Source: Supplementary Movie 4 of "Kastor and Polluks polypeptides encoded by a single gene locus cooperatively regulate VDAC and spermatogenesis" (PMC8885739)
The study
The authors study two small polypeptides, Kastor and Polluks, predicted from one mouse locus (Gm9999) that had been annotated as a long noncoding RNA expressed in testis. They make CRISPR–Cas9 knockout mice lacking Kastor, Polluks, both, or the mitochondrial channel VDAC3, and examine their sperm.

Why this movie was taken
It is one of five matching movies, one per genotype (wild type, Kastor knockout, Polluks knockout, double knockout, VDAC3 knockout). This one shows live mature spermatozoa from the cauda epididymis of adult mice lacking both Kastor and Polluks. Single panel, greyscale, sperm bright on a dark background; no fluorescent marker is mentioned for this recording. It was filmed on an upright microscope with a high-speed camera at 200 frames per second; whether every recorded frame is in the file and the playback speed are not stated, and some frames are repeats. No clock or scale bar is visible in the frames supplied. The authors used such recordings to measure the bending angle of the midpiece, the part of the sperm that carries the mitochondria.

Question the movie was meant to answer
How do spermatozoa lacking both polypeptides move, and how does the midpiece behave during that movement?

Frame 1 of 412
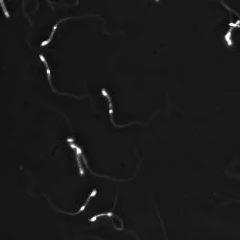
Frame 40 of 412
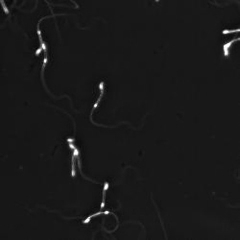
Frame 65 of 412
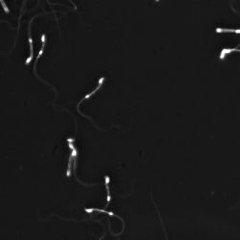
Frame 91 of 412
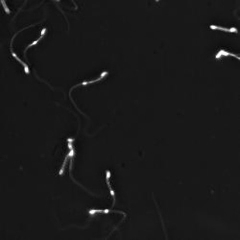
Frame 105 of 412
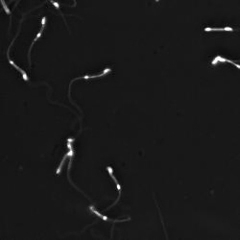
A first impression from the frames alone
Bending is confined beyond the annulus: the midpiece is turned as a lever and rarely becomes part of the wave. Seen: strong bends form and reshape just past the bright spot at the presumed annulus, while the midpiece changes direction widely (the central cell goes nearly full circle) with only a shallow bow. It is not a rigid rod, because bows deepen and flatten (251-271, 317-340). Established: in normal mouse sperm the midpiece takes part in the beat. Inference: losing both polypeptides makes the sheath region stiff or suppresses sliding there, while dynein further back still works. The sharp boundary at the annulus suggests a local mitochondrial-sheath effect rather than a general ATP shortage, which should weaken distal waves too.

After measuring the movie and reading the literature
Double-mutant sperm midpieces bend less, as already reported
In this one movie of sperm lacking both polypeptides, the mitochondria-wrapped midpiece bends about a third as much as in normal sperm (5 of 6 cells fall below every normal cell), as the authors report, and in 3 of 6 cells the bend behind it is a lasting one-sided curve, something also seen in 2 of 7 normal cells.

A mouse sperm normally bends along its whole tail, including the midpiece where mitochondria wrap the axoneme. The first reader saw that in sperm lacking Kastor and Polluks the midpiece swings like a lever and bending is confined beyond the bright spot at its end. I traced head, midpiece and proximal tail in all five movies.

Limits first. There is one movie per genotype, roll angle was not matched, and stiffness was not measured.

The core is real. Midpiece turning has a median of 24 degrees in six dKO cells and 67 in seven certainly separate wild-type cells (p=0.0023); five of six dKO cells lie below every wild-type cell. By track the medians are 84 in wild type, 93 Kastor, 48 Polluks, 29 dKO and 17 VDAC3, but Polluks and VDAC3 do not reach significance by cell (p=0.18 and 0.056). The midpiece loses more than the tail just behind it: their ratio is 0.46 against 1.48, again lower in five of six cells. Tail crossings lower this ratio in two cells, yet an outlier-resistant version agrees. This speaks against a simple energy shortage, and the authors report normal ATP and respiration.

Two parts of the reading need narrowing. First, the bend behind the spot does not always form and re-form. In the central cell, the reader's main example, it is a standing curve of about 40 degrees, steady to within 5-7 degrees, while the cell turns. Three of six dKO cells hold such a bend, but so do two of seven wild-type cells, so it is not a mutant trait. Turning follows bend direction in wild type too. Second, there is no sharp boundary at the annulus: curvature peaks at 1.15 to 2.35 midpiece lengths from the head. In the VDAC3 movie it peaks at 1.05-1.15 in four of four tracks, only two surely separate cells.

Whether the distal tail beats normally is undecided: weaker by track (p=0.047), not by cell (p=0.45).

The main result is in the source paper: Fig. 6d,e plots midpiece bending angle with the same order of the mutants. The nearest outside paper is on CCDC112, a sheath mutant with stiff midpieces and reduced principal-piece amplitude. In SPATA33 mutants the midpiece is inflexible with normal structure, through calcineurin, a serious untested rival.

My best explanation is a fault at the sheath or midpiece (0.75); passive stiffness against lost active bending is open. What is left as new is small: the local ratio, and perhaps where standing bends sit, which has very few cells and no test.

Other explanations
1) Lost calcineurin-type control of midpiece bending: SPATA33 tethers sperm calcineurin to mitochondria, calcineurin also binds VDAC2, and the loss gives an inflexible midpiece with normal ultrastructure. For: both polypeptides bind VDAC. Against: sheath is visibly abnormal here. Untested. 0.25, may coexist with a sheath fault.
2) General energy shortage. For: distal amplitude lower by track. Against: midpiece/principal ratio falls; ATP and respiration reported normal. 0.05.
3) Roll angle or projection. Roll was not measured. Against: the paper's separate sample of 50 dKO and 50 WT sperm shows the same difference. 0.07.
4) Tracing error, or the spot being a cytoplasmic droplet and not the annulus. The same tracer finds 40-129 deg in WT; some WT cells without a spot were left out, a selection difference. Spot distance overlaps across genotypes (about 15-21 px in retained cells). 0.04.
5) Adhering or slow cells. Two clumped tracks were removed; cell 5/10, one of a straight pair, is doubtful and its two tracks were joined by assumption. The other five cells still show low bending.

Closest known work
PMC8885739 (source, opened): same midpiece finding with 50 dKO and 50 WT sperm. Left as new: only the comparison with the tail just behind.
PMC12218091 (CCDC112, opened), nearest outside: sheath mutant, 88% stiff midpieces by curvature tracing, principal-piece amplitude also halved (16.8 vs 34.0 um), frequency unchanged. Differs in gene and reduced ATP. It already compares midpiece with principal piece, so the kind of comparison is not new.
PMC8536318 (SPATA33, opened): inflexible midpiece, normal structure, calcineurin.
PMC8017931 (ARMC12, opened): sheath mutant, VDAC2/3 partners, bent tails, low velocity, normal JC1; no midpiece stiffness in the passages read.
PMC7136151 (KIF9, abstract only): asymmetric waveform giving circular motion.

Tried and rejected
A skeleton tracer missed most cells and was replaced by spot-pair paths; early versions looped back at the head, fixed by masking. Beat-period estimates (medians 34-42 frames) had low spectral quality and are not used. Weaker distal beating in dKO was dropped because it failed by cell (p=0.45). 'Rotation follows bend sign' was rejected as a mutant feature since WT does it too. A standing bend as a dKO-specific trait was rejected: 3 of 6 dKO vs 2 of 7 WT, p=0.37. Significance for Polluks and VDAC3 holds by track only.

